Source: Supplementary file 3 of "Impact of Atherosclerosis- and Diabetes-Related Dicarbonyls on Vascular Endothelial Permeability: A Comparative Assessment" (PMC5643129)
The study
The authors treat cultured human EA.hy926 endothelial cells with one of three small reactive dicarbonyls, malondialdehyde (MDA), glyoxal (GO) or methylglyoxal (MGO), and compare barrier function, cell-edge motility, cytoskeleton and protein modification.

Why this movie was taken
It is the MGO condition in a set of four (control, MDA, MGO, GO). Subconfluent cells on a gelatin-coated slide were kept for 4 hours in 250 µM MGO in a balanced salt solution, then filmed at 37°C with the MGO still present. Phase contrast, 40x objective, single panel, no fluorescent marker. One frame every 20 s for 1 hour (180 frames). No scale bar or clock is seen in the first and last frames.

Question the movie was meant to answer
How do the edges of the cells (lamellipodia) and the contacts between neighbouring cells behave over an hour in the presence of MGO?

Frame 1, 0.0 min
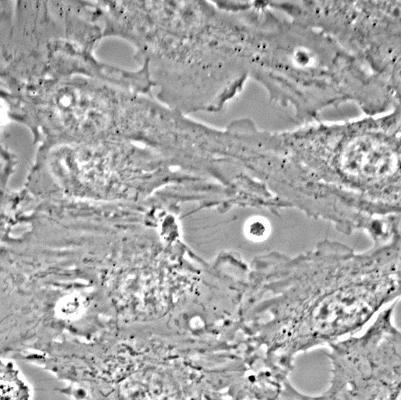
These are EA.hy926 cells, a human endothelial line, spread thin on gelatin and only partly joined into a sheet. In a working endothelium, actin polymerising under the free membrane pushes out flat lamellipodia that probe and close gaps. Where cells meet, VE-cadherin junctions tied to actin hold them together, while actomyosin tension pulls the other way. Methylglyoxal reacts mainly with arginine residues, and also lysines, so four hours at 250 µM could have altered cytoskeletal, adhesion or matrix proteins. The hour ahead tests whether edges still protrude and contacts still hold.

At the start the cells remain well spread, with intact nuclei and granular, organelle-rich cytoplasm around them, so the exposure has not caused wholesale rounding. Several cell-free gaps lie between neighbours, but subconfluent plating alone would leave gaps, so they cannot yet be blamed on MGO. Some gap borders are smooth and concave, as expected of edges under tension between anchored points. Others carry thin, scalloped sheets, including a small rounded lobe in the upper central gap, which are probably lamellipodia. Dark, thickened rims may be ruffles or folded edges. Fine strands crossing the central gap are probably retraction fibres, and the rounded, bright-haloed body there is probably a detached cell or cell fragment. One frame cannot show which edges are advancing.

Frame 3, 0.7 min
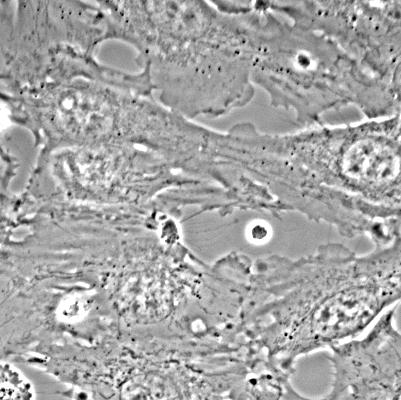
The upper cell facing the upper central gap has pushed its edge forward, so after four hours in MGO this cell can still build and move a lamellipodium. Its dark, thickened rim was still present at 20 s, but by 40 s it had given way to a thin, scalloped sheet covering ground that was bare gap. This supports the earlier reading of that rim as a ruffle. Probably the upturned membrane folded back down onto the gelatin, since an edge that reshapes within one 20 s interval may be unfolding a ready-made actin sheet as well as polymerising new actin.

At the lower border of the central gap, a second thick rim similarly thinned into a scalloped lobe, and a small dark patch appeared beside it, perhaps a new ruffle.

The activity is local. The opposite smooth, concave border and its small lobe held their shape, as did the strands bridging to neighbours, so no contact visibly broke. Whether the new sheet adheres or retracts is not yet known.

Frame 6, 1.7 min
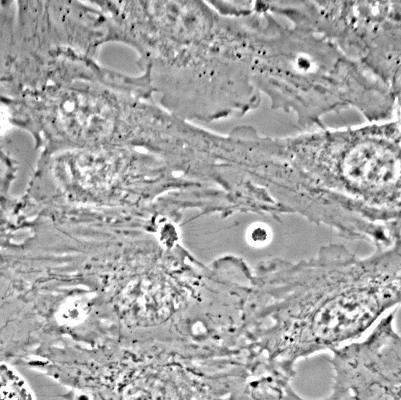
The upper cell is now cycling its lamellipodium rather than advancing steadily. The sheet it laid down has held its new ground and crept slightly further, but by 1.3 min a dark thickening appeared on its rim, and by 1.7 min there were several. These are probably new ruffles, forming where membrane still pushed by actin lifts away from weakly attached gelatin. Such stalling and folding is ordinary in endothelial cells, so it is not in itself evidence of MGO damage.

At the central gap's lower border, the scalloped lobe rounded into a smooth arc with a thickened rim, while the neighbouring dark patch faded within about a minute, as a ruffle would. The sheet beside it seems to have drawn back slightly.

Granules in the upper cell shifted into a row, probably along microtubules, so organelle transport persists. The strands tethering the concave border still hold. Its far end has brightened along the neighbouring cell, perhaps a contact starting to loosen or simply a thicker edge.

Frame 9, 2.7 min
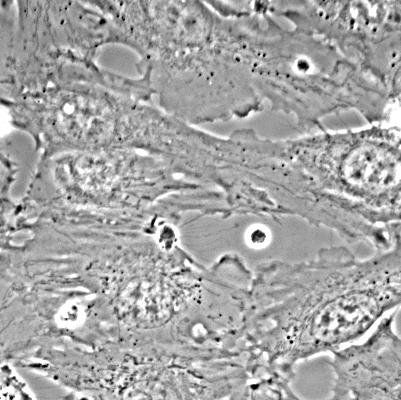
The upper cell keeps its lamellipodium on the new ground while its ruffling shifts along the edge. The separate dark folds joined into a nearly continuous ridge by 2.0 to 2.3 min. By 2.7 min the ridge was concentrated nearest the right-hand neighbour, while the rest of the rim had thinned to a flat, scalloped sheet. Actin assembly is probably being redistributed along the edge, with folded membrane settling back elsewhere. Beside the ruffle, membrane appears to have partly filled the narrow notch between the two cells, a small step toward closing the gap.

Across this gap, the small lobe lost its smooth dome shape, so that edge is not inert. The central gap's lower lobe also became angular and folded.

At the concave border's far end, the bright patch grew into a thick, rounded mass whose leading edge came steadily further into view. Two readings fit: a rounded body lying over the cells is moving in, or the neighbour is bulging or blebbing. Either suits the rounded outline better than a loosening contact, and most of it still lies out of view. The tethering strands still hold.

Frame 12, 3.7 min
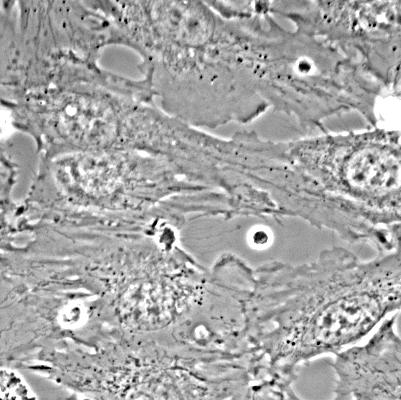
The upper cell is still gaining ground, because part of its lamellipodium is lying flat again. Away from the notch, the thin sheet has moved down close to the opposite border and its small, angular lobe, leaving only a narrow channel of bare gelatin. Toward the notch, the membrane curled at 3.0 min, then straightened by 3.4 min into an oblique edge with a compact ruffle just behind it. Actin there is probably still driving membrane upward while the neighbouring sheet adheres, so advance and ruffling coexist on one edge.

The bright mass at the concave border's far end kept growing into view, with a rounded outline at 3.0 to 3.4 min. A rounded, thick body sliding in over the cells would look like this, and so would a swelling neighbour or large bleb. The strands beside it held throughout, so visible attachments survived.

Around the central gap, the lower lobe keeps folding, yet it is advancing. Measured against particles stuck to the gelatin, its rim has covered about a tenth of the gap's depth there since the start. Ruffling on this edge therefore accompanies protrusion rather than replacing it.

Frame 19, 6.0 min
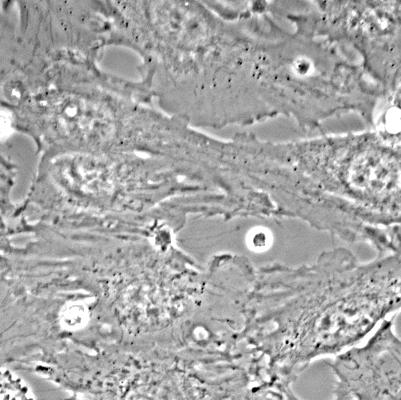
The upper cell has turned its long-lived ruffle back into flat, advancing lamellipodium, filling much of the notch beside its right-hand neighbour. The ruffle first thickened and moved toward the gap, broke up by 5.4 min, and left a finely scalloped rim with only small folds by 6.0 min. Probably the lifted membrane settled and gained adhesion, though some may have been drawn back into the cell. The leading part nearest the opposite border gained little, so the channel there remains open.

The bright mass at the concave border's far end stopped growing. From 4.4 min it shows a bright core and a paler, rounded outer zone, either a bleb or the optical fringe of a thick, rounded body. The nearby strands still hold.

The central gap's lower lobe crumpled into a compact ruffle by 4.7 min, then reopened into an arc. Its rim nevertheless kept moving out and has now crossed nearly a fifth of the gap's depth. At the gap's left tip the dark, thick knot of cytoplasm is being drawn back from the gelatin, so the gap opens at one end while the lobe closes it from below.

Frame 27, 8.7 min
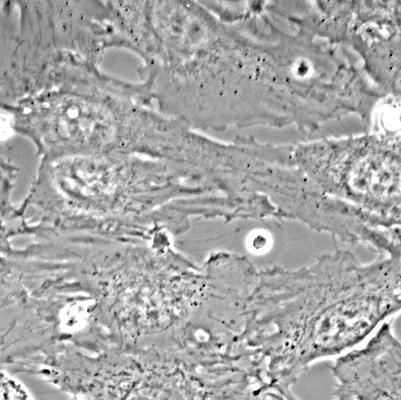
The upper cell is still advancing, but more slowly and with a flatter edge. The rim folds cleared by 6.4 min, a compact ruffle rose at 7.0 min, and by 7.4 min it was gone, leaving a pale, scalloped edge that has crept a little further over the gelatin, so that the gap is now about half its starting depth. Actin-driven protrusion probably still slightly exceeds retrograde flow and tension. The narrow channel stays open, and the strands to the concave border still hold.

In the right-hand cell, dark granules in the thin extension change position, several ending nearer the cell body, probably by motor-driven transport. By 8.4 to 8.7 min the granular body has a sharper, brighter tip, suggesting that it thickened locally, perhaps through contraction. The bright mass beside it now shows nested outlines, which may be only the optical fringes of a thick object.

The central gap's lower lobe ruffles as it goes but has now crossed about a quarter of the gap's depth. The dark knot at the gap's left tip keeps withdrawing. Farther right, a rounded lobe becomes a pointed sheet near a fine strand from the opposite border, possibly the start of a bridge.

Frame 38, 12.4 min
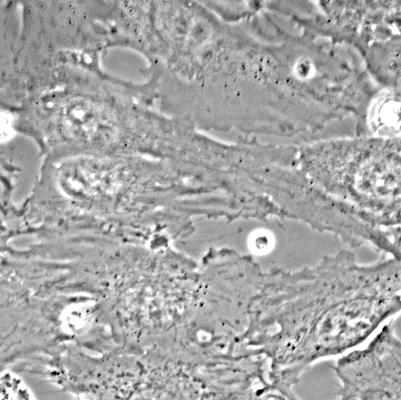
The upper cell is closing the gap along its whole front and not only at its corner. Its scalloped edge moves on by roughly the width of one scallop, fastest toward the right-hand cell, and cuts the bare channel to about a third of the gap's starting depth. Small ruffles come and go while the edge gains, so protrusion now outlasts each local retraction. Next to the bright rounded body, the wedge of bare gelatin acquires a steep new margin by about 10 min and keeps it through 12.4 min. Probably a thin sheet has filled that corner, where adjoining membrane offers anchorage. A contact may be forming, but phase contrast cannot show whether VE-cadherin has engaged.

The right-hand cell's border facing this gap changes from a bright, segmented rim to a thinner, smoother line, as if it has flattened, though focus may contribute. Its sharp tip persists without obvious retraction. The rounded body spreads slightly.

Around the central gap, the fold behind the upper border subsides. The lower lobe crumples into a ruffle again but has now crossed about a third of the gap's depth, so edges both cycle and gain ground in MGO.

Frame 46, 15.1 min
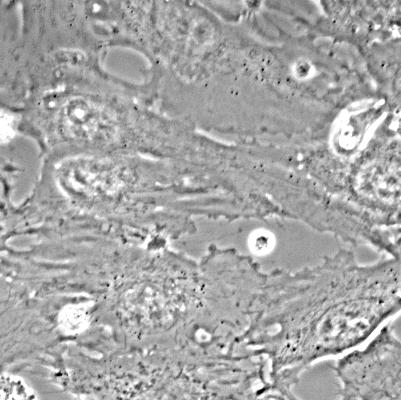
The bright rounded body has broken out of its place at the concave border's far end and moved across its neighbours, so it behaves as a weakly attached cell or large cell fragment and not as a bleb or a bulging part of the neighbour. It shifted slowly until about 13.7 min, then slid toward the upper gap and by 15.1 min had stretched into a teardrop with a tapered end trailing behind. The taper suggests a remaining tether under tension. The body in the central gap stayed put, which argues against general fluid flow, but passive drift, release of a tether and contraction-driven movement all remain possible.

It now overlies the corner of the upper gap and part of the right-hand cell, so the possible contact there can no longer be judged. That cell's bright border has faded, and its granular body and nucleus have edged back from the upper gap since the start, probably leaving only thin membrane behind.

The upper cell's front keeps creeping toward the long cell. Around the central gap, the lower lobe's ruffle subsided with its rim about two-fifths of the way across, while the left tip continues to open.

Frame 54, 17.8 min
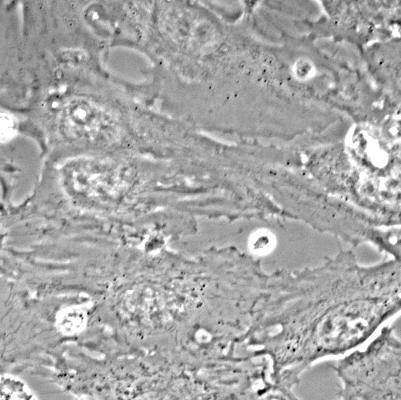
The loose body has lost its tail and rounded up, as expected if the tether holding it gave way or was drawn in. The taper shortens at 15.4 min and is gone by 16.1 min, with bright specks remaining near its former tip, possibly bits of membrane left behind. The body then stays almost still before moving sideways over the right-hand cell by 17.8 min, back toward the side it came from, its dense core tilting. That stop-and-go and return favour changing local attachments over steady drift, but not active crawling specifically. The cell beneath shows no collapse.

Its departure uncovers part of the upper gap's corner, where the upper cell ends in an oblique, thin, scalloped edge instead of an obvious seam. My earlier suggestion of a forming contact is therefore unconfirmed. Along the rest of its front the upper cell has moved close to the long cell, leaving a strip about a fifth of the gap's starting depth.

The central gap's lower lobe flattens its thick fold and now barely advances, holding the two-fifths of the gap's depth it has gained. Farther right, a thin bridge still separates a small pocket from the main gap, so that contact holds.

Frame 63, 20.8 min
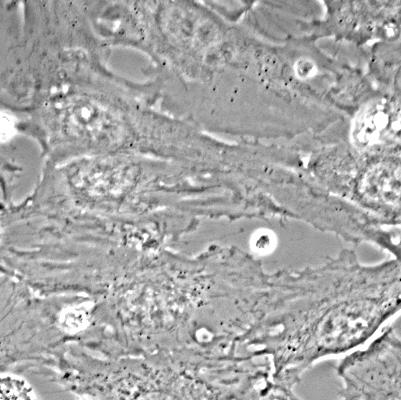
The loose body keeps returning toward the place it left, moving away from the right-hand cell's nucleus and up against the upper cell's corner, while its dense core keeps reorganising. The core swings from steep to nearly level by 18.1 min, stretches along the opposite diagonal by 19.4 to 20.1 min, then breaks into several bright patches. A tethered, tumbling body would do this, but the core's break-up suggests blebbing or internal rearrangement as well; it may be a dying cell. The retreat exposes an intact nucleus beneath, so the underlying cell shows no visible injury.

Behind the upper cell, on the side away from its advancing front, two bare spaces are now plain where folded, lobed margins lay earlier. The cells there are probably drawing apart under tension.

Behind the central gap's upper border, the fold arches into a loop by 19.4 min and largely collapses by 20.8 min, probably a brief actin-driven ruffle on the upper surface. The lower lobe lifts dark folds again but does not give up the ground it gained. The upper cell's oblique edge and the bridge closing off the small pocket both hold.

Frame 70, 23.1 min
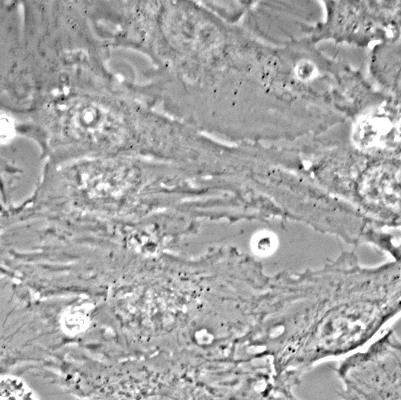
The cells behind the upper cell keep parting, and this is the clearest change of the interval. Both bare spaces there widen, and dark strands stretch across the larger one, probably retraction fibres left as the margins withdraw. The rim on the far side of the smaller space shines brightly, as a thick or rounded edge would. Elsewhere the borders mostly hold.

At the small oval gap in the upper left, a bright particle drifts over the cell above and across the gap by 22.8 min. The thin arc there at 23.1 min is the optical ring around this out-of-focus particle, so the gap's edge itself is unchanged.

The central gap's lower lobe lays its dark fold down again by about 22.1 min, leaving a flatter, scalloped edge that has stopped advancing. Adhesion and retraction there are probably close to balance.

The loose body stops travelling, draws briefly to a point against the upper cell's corner at 21.1 min, then rounds off, consistent with a local tether. Its core keeps rearranging. The adjacent oblique edge holds.

In the long cell, dark granules change spacing, probably through continued microtubule transport, although a focus change affects which are visible. The bridge at the small pocket remains intact.

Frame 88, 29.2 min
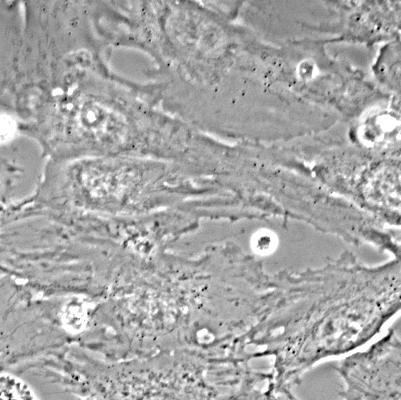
The cells are losing ground in two places while most borders hold. Behind the upper cell, the larger bare space roughly doubles in visible area, mostly between 24 and 27 min, as its margins draw back and leave fine strands across it. Between the granular cell at the bottom and its right-hand neighbour, a small cleft crossed by strands widens into a clear, roughly rectangular window by about 28 min. Contractile tension is probably parting weakly joined membranes in both places while remaining strands hold, but nothing here shows that MGO is the cause.

Edge activity continues elsewhere. Beside the smaller space at the far upper right, a cell exchanges its bright border for a dark, scalloped rim from about 25 min, probably a ruffle. The central gap's upper border sends out a thin spike, either a filopodium or a retraction fibre, while its lower lobe lies flatter and keeps its ground. The dark knot at the gap's left tip stops withdrawing and breaks up into separate granules.

The loose body stays put but bulges: dark patches appear on its near side, then a rounded protrusion by 29.2 min, favouring blebbing over simple tumbling. The oblique edge beside it and the bridge at the small pocket hold.

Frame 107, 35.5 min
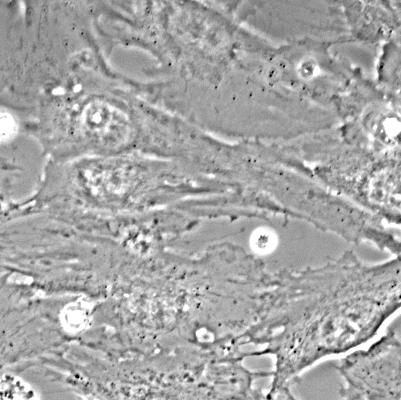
The loose body draws in its protrusion and becomes less sharply rounded, uncovering active membrane at the upper gap's corner. Its bulge and bright outer ring fade from about 32 min while a bright core remains, suggesting retraction or flattening, though focus and a slight shift toward the edge of view may contribute. Beside it, a thin-edged lobe appears by 33.5 min, becomes scalloped at 34.5 min, then crumples into a dark fold by 35.5 min. This is probably a small actin-driven ruffle, but whether it belongs to the loose body or a cell beneath is unclear.

At the bottom contact zone, the window widens modestly toward the granular cell, and the pocket below it becomes clearer. Cross-strands still separate the openings, so the cells are probably parting under tension without complete contact failure.

The central gap's lower lobe redraws a distinct scalloped arc without closing the gap. The spike opposite persists through the interval, shorter at the end, and the far-right rim stays thick, so edge remodelling continues without coordinated advance.

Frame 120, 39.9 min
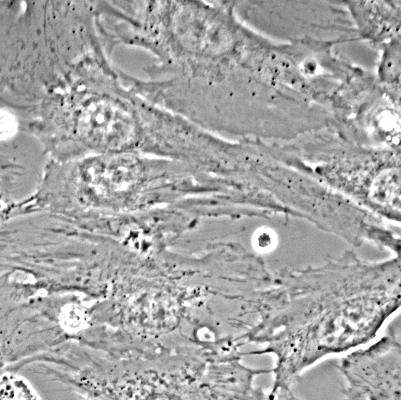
The membrane at the upper gap's corner completes another ruffle-and-settle cycle. The dark fold bends and thickens by about 37 min, stays raised through 38.5 min, then sinks into a thin, irregular sheet by 39.9 min, while the scalloped margin beside it remains spread. Probably actin first lifted membrane that then settled or was drawn in; the gap itself hardly narrows.

The bridge at the small pocket gives way. Its neck thins from about 36 min, and by 38.5 to 39 min two pointed tips face each other across a narrow bare channel joining the pocket to the central gap. A thin membrane contact drawn out from both sides probably parted under tension.

The loose body keeps remodelling: small rounded lobes appear around its bright core at 36.9 min and several remain at the end, which supports blebbing, though its state cannot be identified.

At the far right, the long-lasting thick rim thins after about 37.5 min, as a subsiding ruffle would, although a focus shift also sharpens nuclei and granules. In the long cell, granules cluster by 38.5 min and then spread along its axis, so transport continues.

The bottom window stays open, its cross-strands now taut and thin but unbroken. The central gap's other borders and spike largely hold.

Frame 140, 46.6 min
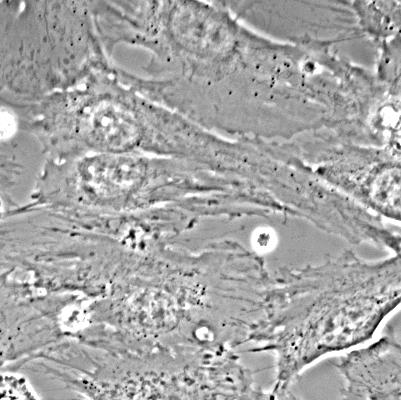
The loosening contact at the bottom opens further as its lower cross-strand thins to a fibre. The granular cell and its right-hand neighbour kept a thick strand between their two openings until about 43 min. By 44.6 min only a hair-thin line crosses there, so the two openings read as one larger cleft, still present at 46.6 min. Cytoplasm probably drained out of the bridge into the cells on either side and left a retraction fibre that still spans the space, so this is a drawn-out tether and not a snapped one. The granular cell's margin rounds off as the bridge thins, and the neighbour's lower tail starts to split into separate strands. The upper cross-strand stays thick. Blaming MGO would need evidence this field cannot give.

Elsewhere, edges cycle without coordinated advance. The upper gap's corner flattens into a scalloped lobe by 42 to 43 min and stays spread. The central gap's lower lobe ends with a more raised, probably ruffled fold. The loose body keeps changing outline, with bright lobes below its core. Granules in the long cell continue to shift along its axis.

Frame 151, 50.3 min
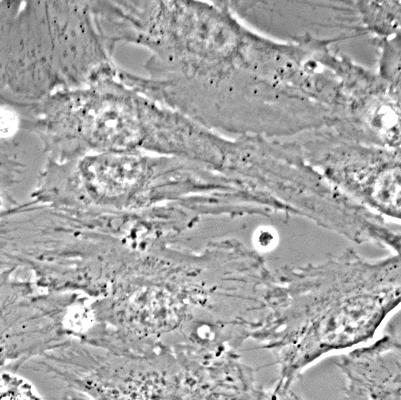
The long cell is gathering some of its organelles at its border with the right-hand cell, so intracellular transport still runs more than four hours into MGO. Dark granules scattered along that cell at 46.6 min bunch beside the border by about 48.9 min and end as a small cluster against it, while two others farther back draw close together. Such uneven, individual movement is what motors on microtubules would produce, rather than the whole cytoplasm shifting. Across that border, the right-hand cell's sharp tip pales and perhaps backs off slightly as the bright line beside it lengthens. That could be slight retraction, but focus may contribute.

The bottom cleft grows by about half again. Its upper cross-strand thins from the granular cell's side, leaving a dark stub on the neighbour, so the slit above it joins the main opening by 50.3 min. The earlier, lower strand survives as a fine fibre, and the neighbour's tail beside the cleft is reduced to a few strands.

The central gap's lower lobe settles again from its raised fold into a thin, irregular edge without gaining ground. At the junction below the oval gap, a dark, curled fold appears, probably a new ruffle. The upper cell's scalloped margin holds.

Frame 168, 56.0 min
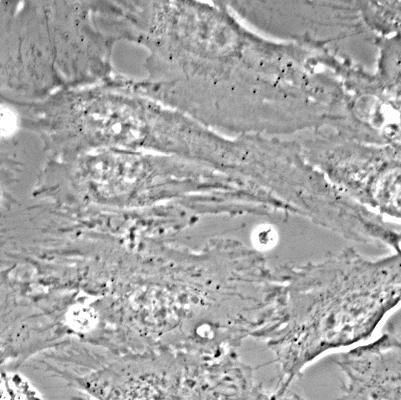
The ruffle below the oval gap completes its cycle: the dark, curled fold shrinks from about 52 min and is nearly gone by 54 min, leaving a flatter border. The gap ends slightly rounder and deeper on that side, so the membrane was probably drawn back rather than spread into new ground.

At the far left, the cell with the lower of the two stacked nuclei loses a long strand that ran from near its pointed corner. It fades between about 51 and 54 min while the corner's short, dark tip stays in place. A tether may have detached or thinned, but there is no clear recoil, and a focus shift that also softens the nuclei could contribute.

The loose body ends with a pale, round lobe beside its bright core, further support for blebbing. The bottom cleft stays open but no longer grows. Its upper strand is reduced to a stub on the neighbour, while a hair-thin fibre from the lower strand still spans the space, so the two cells remain tethered without being joined. The upper cell's scalloped margin and the central gap's borders largely hold, so edges still remodel without coordinated closure.

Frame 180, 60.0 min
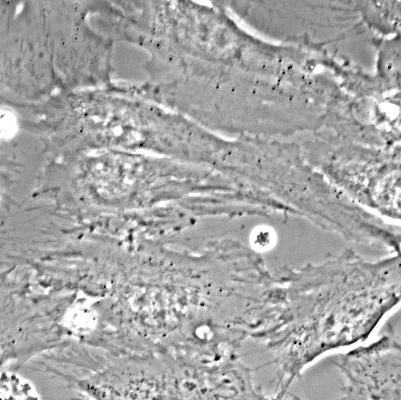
The cells end the hour still moving organelles and holding most of their borders, but without closing their gaps. In the long cell, a pair of dark granules separates, one heading back along the cell while the other moves toward the right-hand border. The cluster beside that border loosens and re-forms before partly spreading out, so the gathering I noted at 50.3 min was temporary. Such independent movements suit motors pulling individual organelles along microtubules.

The upper cell's scalloped margin makes only small shape changes, and its corner lobe persists. The loose body's pale lobe dims by 60.0 min, either settling or drawing in, although focus also softens nearby detail. The bottom cleft remains open, a fine fibre still across it.

Seen over the hour, whole cells have shifted too. The upper of the two stacked nuclei at the left ends about half its own length nearer the gaps, and the right-hand cell's nucleus has moved away from the upper gap, while the nuclei at the bottom hardly moved. In MGO, then, two lamellipodia took and kept ground in the first third of the hour, and contacts behind and below them opened without resealing. This movie alone cannot assign either outcome to MGO.

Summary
EA.hy926 cells balance actin-driven lamellipodia, which cover bare matrix, against actomyosin tension, which tests contacts and tethers. After four hours in MGO, both remained active. Judged against particles stuck to the gelatin, two edges took lasting ground. The upper cell advanced fast for 6 min and then crept on until about 20 to 25 min, leaving a thin strip before the long cell. The central gap's lower lobe crossed about two-fifths of the gap in 15 min, ruffling all the while, then held. That gap still ended nearly as large, because the dark knot at its left tip withdrew over the first 25 min.

Other spaces opened. Two bare areas behind the upper cell were plain by 20.8 min, and the larger roughly doubled by about 30 min. The small pocket's bridge parted by about 39 min. A bottom cleft widened from about 28 min, enlarged most between 44 and 50 min as its cross-strands thinned to fibres, and did not reseal. A loose body crossed its neighbours after 13.7 min, turned back and kept changing shape, probably by blebbing. Granules moved individually, and two cells carried their nuclei about half a nuclear length.

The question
Partly answered. With MGO present, edges protruded, ruffled and settled, and two gained lasting ground early (0.0 versus 17.8 min). Contacts behaved unevenly: many held, while those behind the upper cell, at the pocket and at the bottom parted (17.8, 39.9 and 60.0 min). The cells neither froze nor closed into a sheet. The untreated movie shows the same kinds of event: a slit between two cells closes by about 20 min, a lamellipodium extends and withdraws within about 15 min, and other spaces open. With one field of each, no effect of MGO on edge speed or contact stability can be claimed. In HUVEC, 200 µM methylglyoxal does halve electrical resistance and disrupts ZO-1 [PMC11535046], but no junction marker is visible here.

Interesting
The upper cell gains ground at one gap while space opens on its opposite side, and the central gap closes from below while opening at its tip. This could reflect polarised migration that moves gaps rather than closing them. I am confident of the changes, less so of their link. Wider-field tracking with F-actin and VE-cadherin reporters, compared with control, would test it.

The loose body trails a taper, rounds up, reverses and sprouts lobes over intact neighbours. It could be a dying, weakly attached cell or a large fragment. Its movement is clear; its identity is uncertain. Annexin V, a membrane-impermeant dye and a nuclear stain would distinguish these.

At the bottom contact, thick bridges thin within about two minutes to fibres that still span the cleft at 60.0 min. Adhesion at the fibre's ends seems to outlast the broad contact, as if tension pulls the cell bodies apart and leaves retraction fibres. I am confident of the sequence, less so of the mechanism. Myosin inhibition, laser cutting of strands and VE-cadherin imaging, with and without MGO, would test it.

